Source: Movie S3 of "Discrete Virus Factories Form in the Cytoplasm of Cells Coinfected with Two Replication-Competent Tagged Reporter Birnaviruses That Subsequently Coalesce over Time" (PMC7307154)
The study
The authors made infectious bursal disease virus (IBDV, a birnavirus with a two-segment double-stranded RNA genome) carrying small tags on its VP1 polymerase, and used it to follow virus factories, the cytoplasmic sites where the virus replicates, in chicken DF-1 fibroblasts.

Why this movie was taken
It is part of the test of the cytoskeleton's role in factory behaviour. Cells were transfected with GFP1-10, infected 24 h later with PBG98-VP1-GFP11 virus (MOI 1), and treated with nocodazole, which depolymerises microtubules, from 2 h after infection. Green is GFP reassembled on VP1; the authors use the green foci as a marker of virus factories. No other structure is labelled. Single panel, live confocal imaging, one infected cell, stated as one image every 4 min from 20 to 22 h after infection (the 38 frames would span about 2.5 h at that interval). Scale bar 10 µm.

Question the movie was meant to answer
How do the green foci behave over time in a cell treated with nocodazole: do they move, and do their number, size or contacts with one another change?

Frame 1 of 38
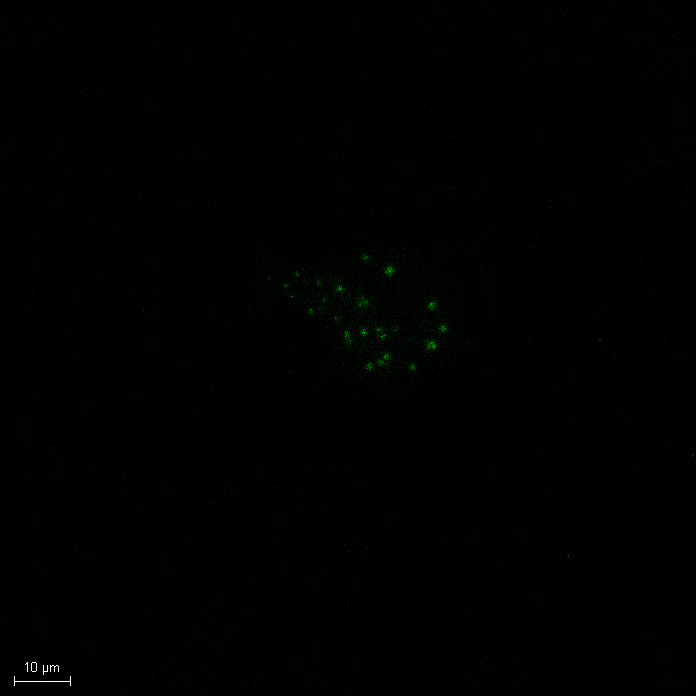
The virus has spread its replication over many separate factories in this fibroblast's cytoplasm: VP1-GFP gathers in some two dozen foci, most about 1–2 µm across or smaller, spread over roughly 30 µm. VP1 is the IBDV polymerase. Its short GFP11 tag lights up only after binding the GFP1-10 fragment made by the cell, so the signal reports VP1 that has found its partner, not RNA synthesis itself. A weak haze around the foci suggests a dilute cytoplasmic VP1 pool that could exchange with them.

Birnaviruses have a single-shelled particle and no transcribing inner core like that of reoviruses; their genome works as a ribonucleoprotein with VP1 and VP3. Concentrating these components in factories probably favours replication and assembly. In many virus infections, microtubule motors carry such bodies together, while diffusion and cytoplasmic flow can also cause encounters. Nocodazole, present for about 18 h, should remove the microtubule route, although no tubulin marker confirms it here.

The larger foci ring an empty area that is probably the nucleus, while smaller ones extend into a tapering side of the cell. Several lie close together or touch, but one frame cannot say whether they are fusing, separating or merely overlapping.

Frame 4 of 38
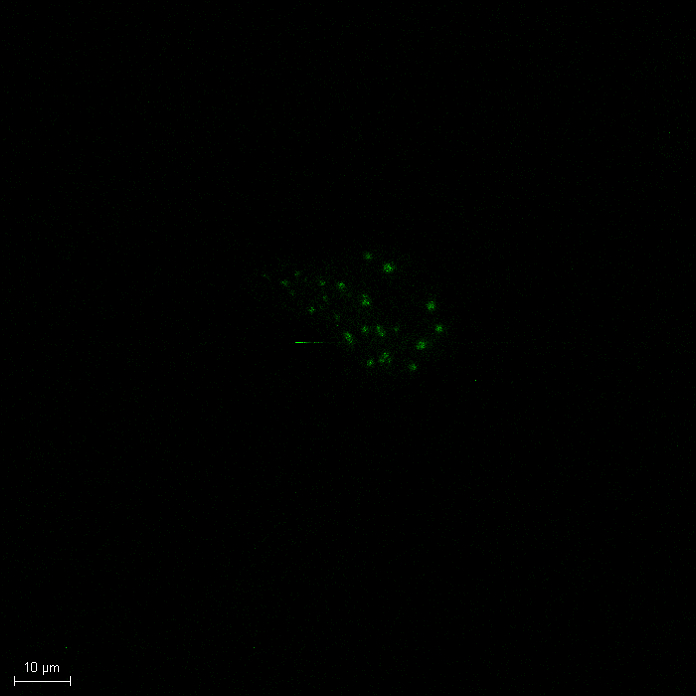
The factories are jostling rather than travelling: over about 12 minutes most shift by less than 1 µm relative to their neighbours, and the overall arrangement is kept. One larger focus at the rounded side of the cell is the exception, moving about 1.5–2 µm inward while the focus nearest to it moves much less, so whole-cell drift cannot explain it. Its net speed, roughly 0.1–0.2 µm per minute, is far below typical microtubule-motor runs of about 1 µm per second. Constrained diffusion, actin-driven flow or slow cytoplasmic rearrangement would suffice, although 4-minute sampling could miss brief runs.

Two close groups beside the probable nucleus now look more compact, with their separate VP1-GFP peaks partly blended. This could be early coalescence of fluid-like factories, but overlap in depth would look the same, and no pair has clearly rounded into one body. Focus number and size are otherwise essentially unchanged; the thin streak outside the cluster is confined to a scan line and is probably not a moving factory.

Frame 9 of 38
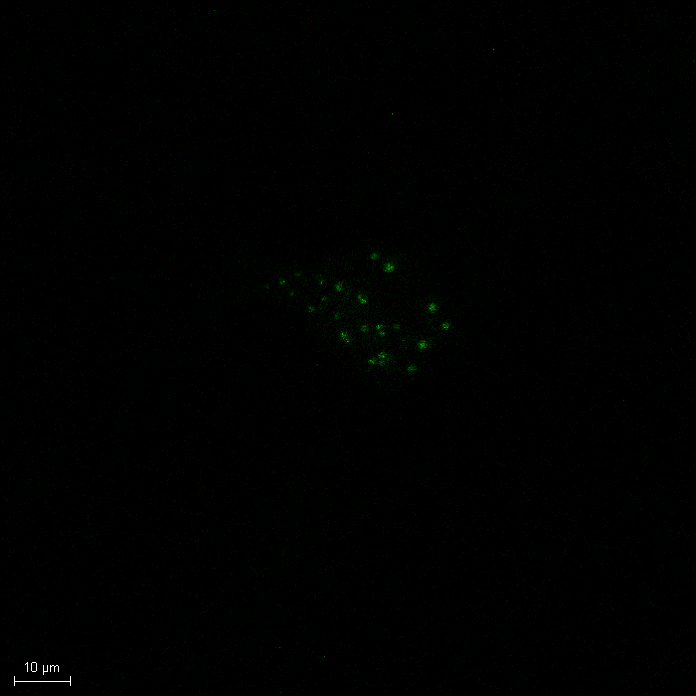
The factories keep a loose, individual mobility, and proximity has not led to clear fusion. Over about 20 minutes most stay within 1 µm of their places, but a few shift in different directions. A small focus near the top of the cell comes roughly 0.8 µm closer to its larger neighbour and then stalls, one at the rounded edge creeps about 1 µm outward, and a faint one at the tip of the tapering side drifts about 2 µm. These mixed directions argue against whole-cell movement, and the net rates, near 0.1 µm per minute or less, again need no microtubule motor. Confined diffusion or slow actin-driven flow is probably enough.

In the lower group, two foci have closed from nearly 3 to about 2 µm and now abut, still with distinct VP1-GFP peaks. The pair above them, which I read earlier as possibly coalescing, shows two peaks again, so overlap or transient contact is more likely. Focus number and size are essentially unchanged.

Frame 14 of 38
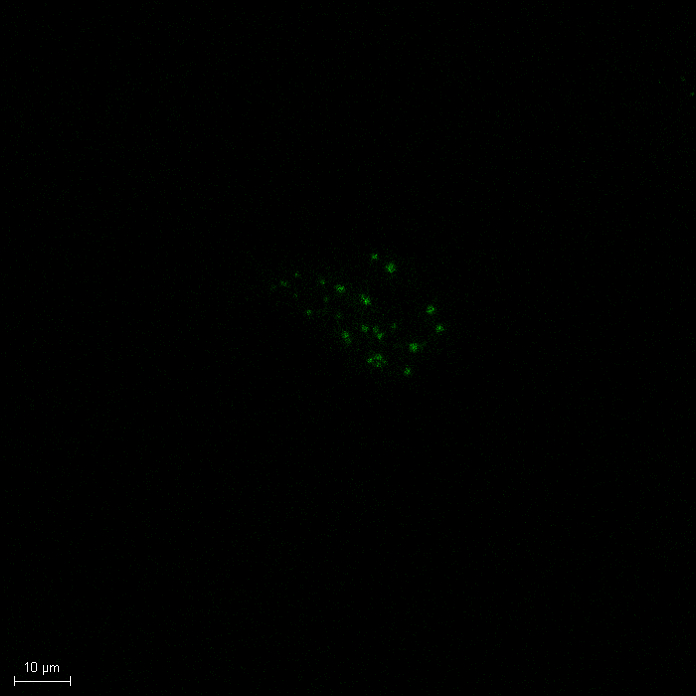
The rounded side of the cell is now shifting its factories inward together, adding a local coordinated movement to the individual jostling. Over about 20 minutes two neighbouring foci there move roughly 1.2 and 1.5 µm toward the cell interior, and two others follow by 0.5–0.8 µm, while the upper and central factories mostly stay within about 0.5 µm. The outward creep seen earlier at this edge has reversed. At less than 0.1 µm per minute, slow cortical retraction or actomyosin flow probably carries them. In other cells, microtubule loss releases GEF-H1 and raises RhoA-driven contractility (PMC7399486), but neither actin nor the cell edge is labelled here. At the opposite end, the faint outermost focus of the tapering side closes on its brighter neighbour from about 2.8 to 2.0 µm.

Contact still does not produce fusion. In the lower group, the neighbouring factories remain pressed together but retain separate VP1-GFP peaks. In untreated cells the same VP1 tag exchanges within factories in about two minutes (PMC8941928), so their interior is fluid and a stiff core is an unlikely reason. A slow-merging surface, material caught between them, or different depths would fit better. Focus number and size show no clear change.

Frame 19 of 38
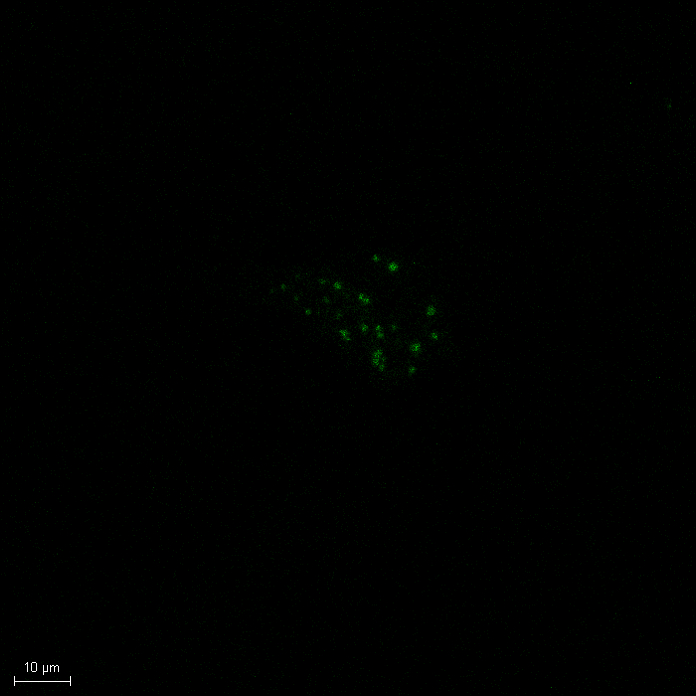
The lower group of factories is rearranging while in contact: its members change places, but VP1-GFP still does not settle into one rounded body. A small focus that lay to one side joins the main group within about 8 minutes, and the group then stretches into a column roughly 3 µm long with uneven VP1-GFP peaks. This could be slow, incomplete coalescence, but deformable clustering or factories sliding past each other at different depths would look similar. The lower apparent number of foci here is therefore not evidence of fusion.

At the rounded side, one factory moves about 1.7 µm, closing the gap to the next one from nearly 6 to about 4 µm, while its upper neighbour barely moves. The two lower factories drift slightly outward, so the coordinated inward shift I described earlier was local and brief rather than sustained retraction. Elsewhere most displacements stay below 1 µm. Slow actin-driven flow or confined diffusion would be enough to bring factories together without microtubules, though this movie cannot separate the two.

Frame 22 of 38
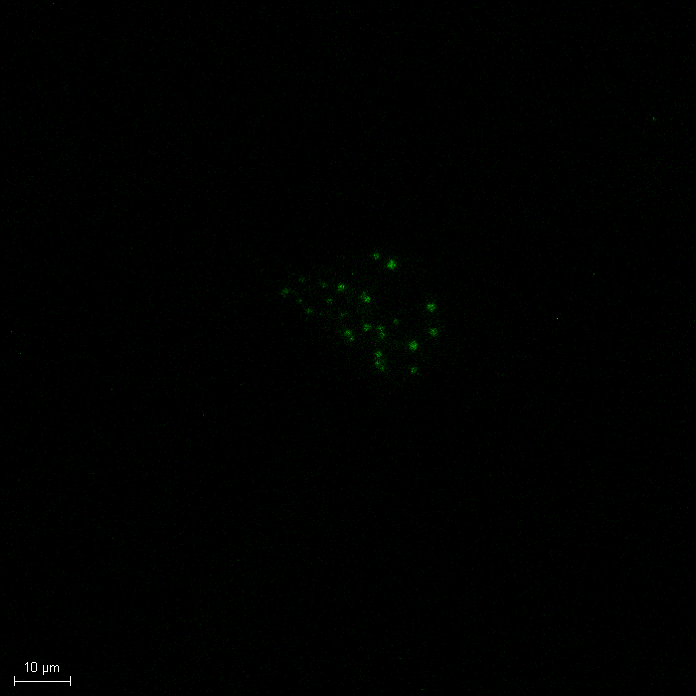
The lower group of factories does not consolidate. Its column resolves into an upper VP1-GFP body and a lower, still-touching pair within the first 4 minutes, blends again at 8 minutes, and is resolved once more at 12. The uneven column in my last note was therefore more likely crowded or overlapping factories than lasting coalescence. A small focus beside the probable nucleus also stands out more clearly from its larger partner, as it has on and off before.

The tapering side and the centre of the cell are drawing their factories toward the rounded side by about 0.5–1 µm over 12 minutes. So many neighbours share this shift that slow cytoplasmic flow or cell contraction is more likely than independent transport; neither appears to need microtubules. Several tapering-side factories also begin to sink toward the lower part of the cell, by 0.4–0.8 µm, while the two upper rounded-side ones rise by about 0.6 µm: the cytoplasm is starting to turn.

At the tapering tip, two faint foci close from about 2 µm and now appear as one broad patch. They have met or overlap, but a dim, irregular patch is not evidence of fusion. Elsewhere, number and size show no clear change.

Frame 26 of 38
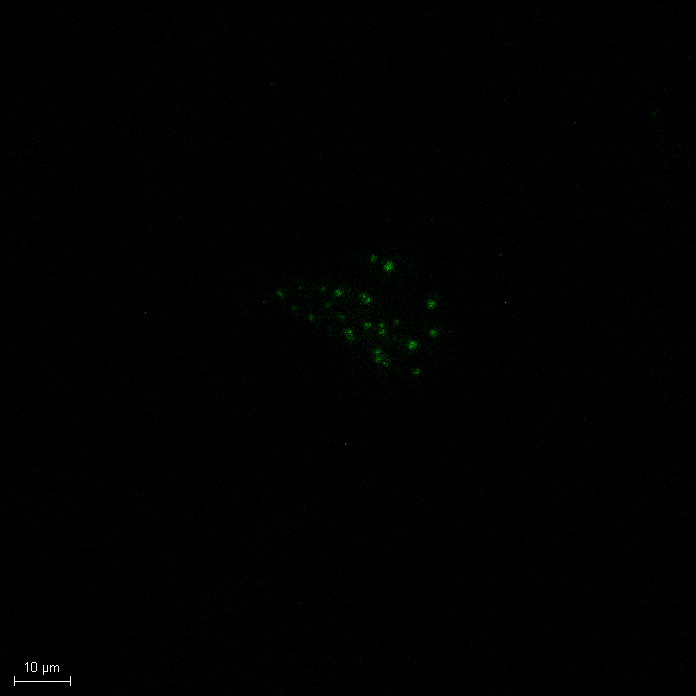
The tapering side of the cell is now carrying its factories sideways as a group. Over about 16 minutes, several shift 0.7–1.5 µm toward the lower part of the cell while the central factories move 0.4 µm or less and the top rounded-side one rises 0.5 µm, so the array turns by about 3°. The inward draw I described has not continued: the outermost two move outward 1–2 µm within 4 minutes, then recover part of that distance at most. Shared movement fits slow flow, shape change of this extension or turning of the whole cell, probably driven by actomyosin, better than directed transport of single factories.

The broad VP1-GFP patch at the tip has become one compact focus within 4–8 minutes and remains single. It holds about 1.5 times the VP1-GFP of the brighter partner before contact, at least what the two held together, while comparable foci elsewhere keep their brightness. That is what fusion predicts; one partner slipping out of focus would not add signal to the other. It is the best fusion candidate so far, though better focus could also raise so dim a signal.

The lower group packs more closely, with its main peaks closing from about 1.6 to 1.1 µm, yet stays uneven. Factories elsewhere keep their size and separate peaks, so contact rarely produces one rounded body.

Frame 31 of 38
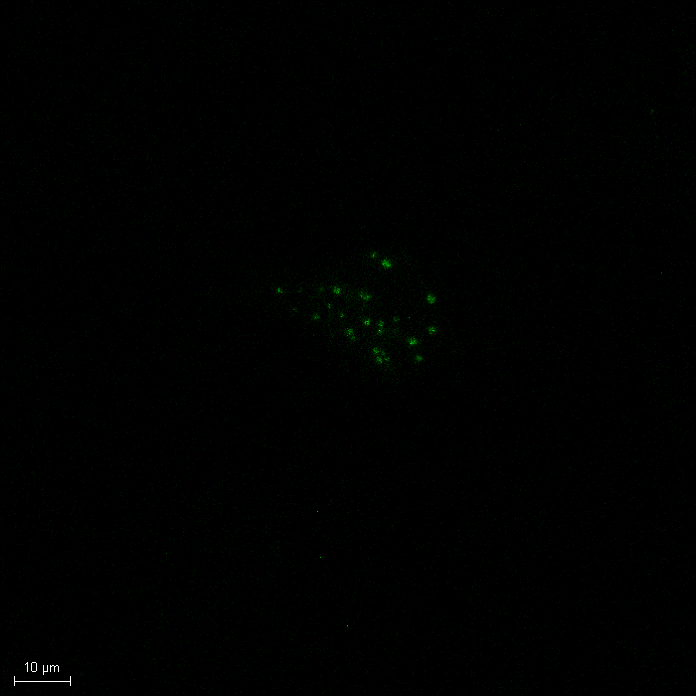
The lower group of factories loosens again, so its tighter packing in my last note was another temporary approach. Its two main VP1-GFP peaks separate from about 1.1 to 1.6 µm, with smaller peaks beside them, while the group's total VP1-GFP does not change. Factories can therefore stay close for over an hour and rearrange without rounding into one body, which favours adherence, a slow-merging surface or overlap in depth over ready fusion.

At the rounded side, the lowest factory moves about 2.5 µm over 20 minutes, toward the top of the cell and its neighbour. Most others share only a 0.4–0.5 µm shift the same way, so it genuinely gains on that neighbour, closing the gap from about 4.9 to 3.1 µm without contact. At roughly 0.1 µm per minute, local actin-driven flow or slow retraction is more likely than motor transport.

The turning of the array continues more slowly. The top rounded-side factory rises about 0.9 µm, while the uppermost one of the tapering side still sinks about 0.6 µm against the general upward shift; other tapering-side factories have largely stopped sinking, and one moves about 0.9 µm inward. The tip focus stays single at its higher brightness, keeping it a likely fusion, and number and size otherwise hold.

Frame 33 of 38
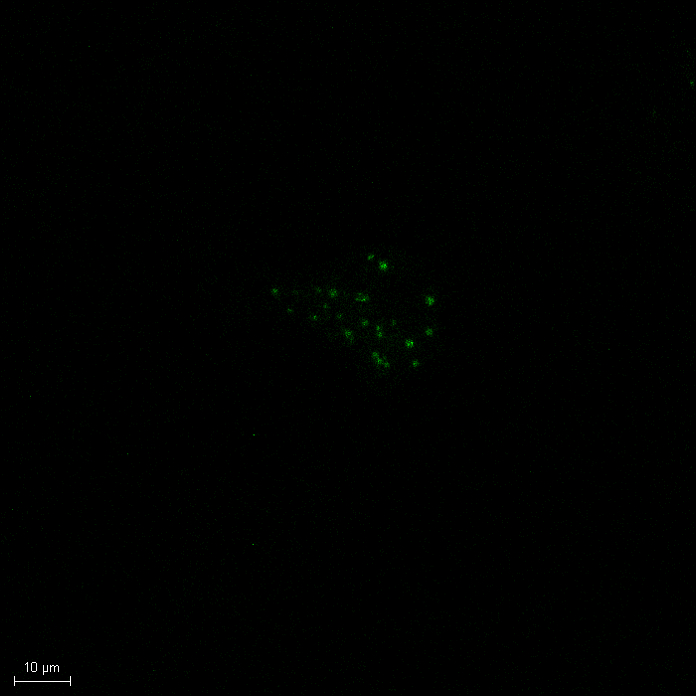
The factories now shift mostly as one array, about 0.5 µm toward the tapering side and the lower part of the cell, largely in the last 4 minutes. Factories all around the probable nucleus take part, so slight movement of the whole cell or the stage explains this better than transport of individual factories. Without a fixed landmark in the field, those two cannot be separated.

Beyond that shared shift, few factories move on their own. The lowest one on the rounded side moves about 0.7 µm away from its neighbour, reopening the gap from about 3.2 to 3.8 µm. The approach in my last note was therefore partly reversed, which fits wandering or fluctuating flow better than steady directed transport. In the lower group, the VP1-GFP peaks rearrange into a short slanting chain, still uneven and unfused. The tip focus stays single, and focus number and size show no clear change.

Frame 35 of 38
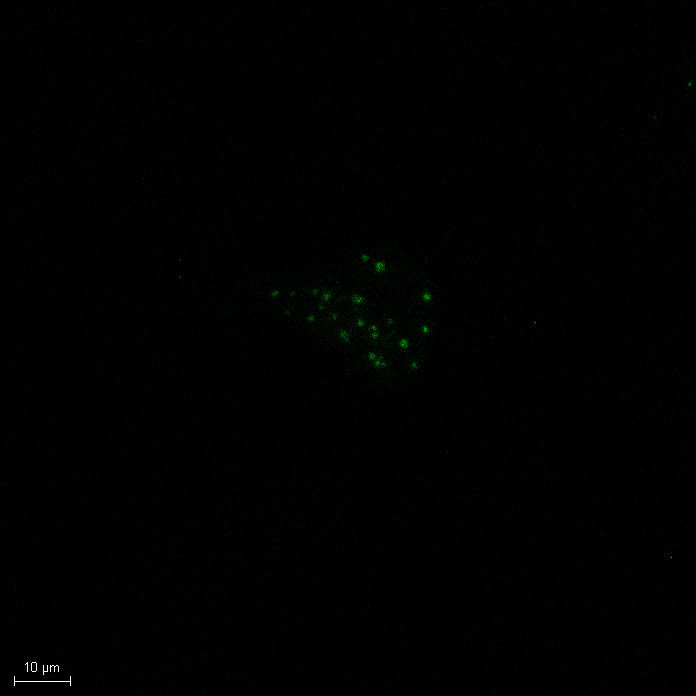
The cell or its cytoplasm continues to shift toward the tapering side, carrying most factories another 0.6–1 µm over 8 minutes, while the tip focus barely moves along that axis. A stage or whole-cell shift could supply this common part, but not the differences: the two upper rounded-side factories rise 0.4–0.7 µm while most in the tapering side sink slightly, a turn of only about 1°. The spacing of the array as a whole does not measurably shrink, so this is not a general contraction. Slow local flow or a slight turning of the cell fits these differences; actomyosin is the probable driver, though actin is unlabelled.

Individual wandering continues. The lowest rounded-side factory lags behind, widening its gap from about 3.7 to 4.2 µm and undoing much of its earlier approach. The top pair keeps a spacing of roughly 3 µm. The lower group and a close central pair keep distinct VP1-GFP peaks, so contact again brings no clear fusion, and focus number and size hold.

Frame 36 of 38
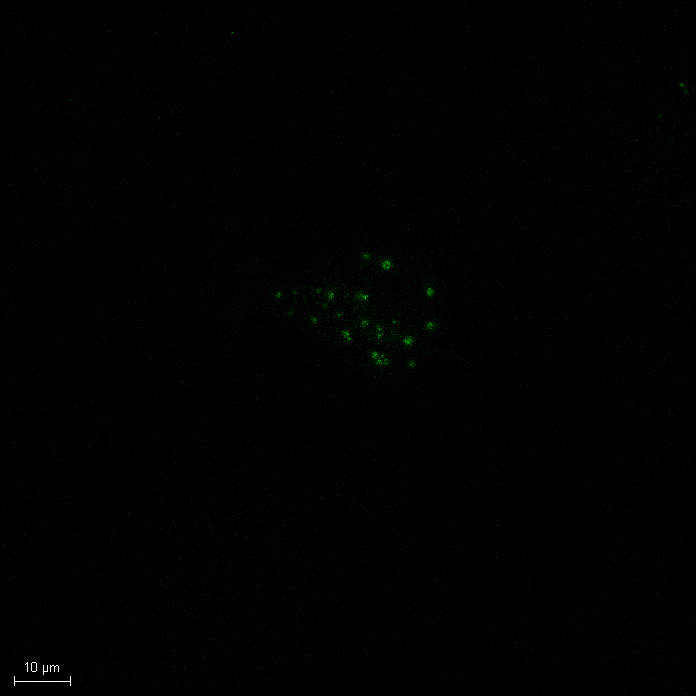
The array of factories has swung back. Within 4 minutes most move about 0.5–1 µm toward the rounded side, reversing most of the shift toward the tapering side. The upper rounded-side factories rise another 0.6–0.8 µm, while some in the tapering side sink slightly. Movement of the stage or of the whole cell could explain the common swing, but not these different directions; reversible actomyosin-driven flow is a plausible source of those.

Individual mobility remains on top of this. The larger factory of the top pair moves about 1 µm while its small partner hardly moves, opening their gap from about 3.0 to 3.9 µm. The lowest rounded-side factory moves slightly inward, against the general shift. The lower group and the close central pair move along with their surroundings, still with uneven, unmerged VP1-GFP peaks. Neighbours carried together can thus stay in contact without fusing, and focus number and size show no clear change.

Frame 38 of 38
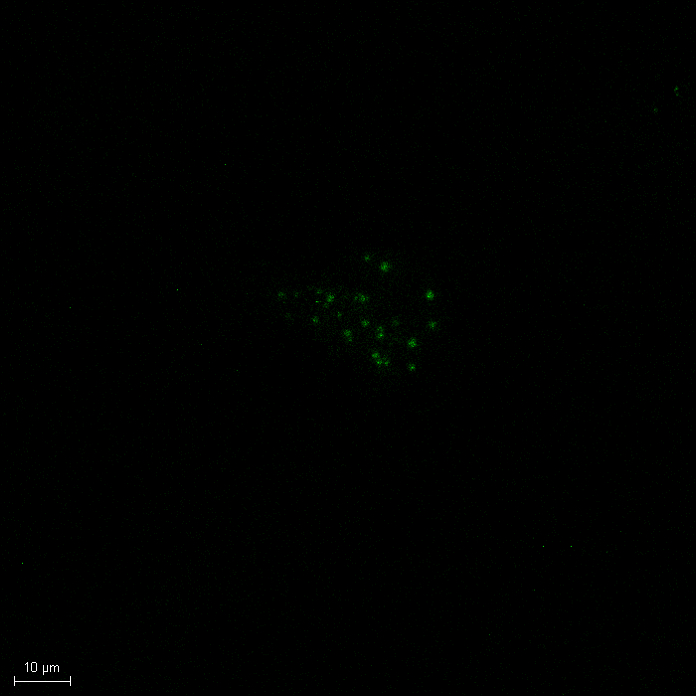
The common swings have subsided. Over 8 minutes the top rounded-side factory sinks about 0.6 µm, undoing most of its last rise, and most central ones move less than 0.5 µm. Only the third rounded-side factory moves as much as 0.8 µm, outward, and the top pair closes from about 3.9 to 3.5 µm, so its separation was also partly reversed. The lower group still shows about three touching, unmerged VP1-GFP peaks. The tip focus shifts about 0.4 µm inward and dims only in the last frame, after holding the pair's combined VP1-GFP for nearly an hour. One dim reading, probably a small focus change, does little to weaken fusion.

Across the movie, factories in this cell keep moving despite presumed microtubule loss, slowly and mostly by individual wandering and shared flow. One displacement lasts: the upper factories of the tapering side end about 3.5 µm lower, and the top rounded-side one about 1.8 µm higher, so the array has turned. Contacts are common and sometimes long, only the tip pair probably fuses, and number, size and total VP1-GFP signal stay nearly constant. Few forceful encounters or slow merging at factory surfaces could explain this; separating nocodazole's effect requires an untreated cell.

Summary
IBDV keeps its VP1 polymerase in many separate cytoplasmic factories, about two dozen in this fibroblast. A weak surrounding haze suggests a dilute VP1 pool that could exchange with them. At 4 minutes per frame, the movie spans about 148 minutes. Most factories end within about 2.5 µm of where they began. One on the rounded side moves about 3 µm inward by 52 minutes, then largely stays there, and the upper ones of the tapering side end about 3.5 µm lower.

Individual wandering continues throughout. Typical displacement is about 0.3 µm in 4 minutes, 0.6 µm in 20 and 1.4 µm in 80, growing roughly with the square root of time, as undirected wandering would. Shared movements lie on top: an inward shift on the rounded side (32–52 minutes), a slow turning of the array (mainly 72–120 minutes) in which the tapering side sinks and the rounded side rises, and a reversible common shift (124–140 minutes). Actomyosin probably drives the local ones; whole-cell or stage movement may supply the last. Nocodazole should have removed microtubules, but tubulin is unlabelled.

The lower group gathers by 32–52 minutes, then tightens, loosens and rearranges. It begins and ends with about three VP1-GFP peaks. Two faint tip foci meet at about 84 minutes and are one compact focus from about 92 minutes, holding at least their combined VP1-GFP.

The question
The factories move, but slowly and mostly without lasting direction, and number, size and total signal show no clear net change (frames 1 and 38). Contacts form and can last well over an hour without a clear merger (frames 9–38, lower group). The tip pair is the one probable fusion (frames 22–26): the single focus is about 1.5 times as bright as its brighter partner was, for nearly an hour, while other foci are unchanged. Its dimming in the last frame alone is weak counter-evidence.

The movie answers the descriptive question fairly well: movement is clear, and fusion is rare, though dim foci, one optical plane and 4-minute sampling could hide small events. In a companion movie of the study, whose treatment I do not know, two pairs touch for several frames and then round into single foci, while the whole signal grows; mergers are thus visible with this marker. This movie cannot show what nocodazole changed. That needs untreated cells, confirmed microtubule loss, and many cells. A later review reports that nocodazole reduces large-scale factory movement and coalescence (PMC10218678), but slow movement in one cell does not prove it.

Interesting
1. Touching factories resist merging. The lower group stays uneven, and a central pair stays about 1–1.5 µm apart, still two peaks, from first frame to last. In untreated cells at 16 h, VP1 in factories recovers from bleaching within about two minutes, and factories are not membrane-bound (PMC8941928), so a stiff core or an enclosing membrane is an unlikely barrier unless the drug or the later time changes this. Slow merging at the surface, cytoplasm or membrane caught between them, or different depths remain. Contact without visible merging is fairly certain; the cause is not. Fast z-stacks and bleaching one member of a touching pair in nocodazole-treated cells would test it.

2. Neighbouring factories share local movements, and the array slowly turns by roughly 6° (frames 19–31 above all). Contractile flow, perhaps raised by microtubule loss, may stir them, or the whole cell may turn. Confidence is moderate, because no fixed landmark is in view. Imaging actin and a fixed landmark, with blebbistatin or a ROCK inhibitor, would test it.

3. Larger factories lie around the probable nucleus and smaller ones in the tapering extension, throughout. Local VP1 or viral RNA supply, or earlier growth and merging, could set this. The pattern is clear in this cell, but the thin extension may bias apparent size. Volumetric imaging from early infection, with viral RNA FISH, would test it.

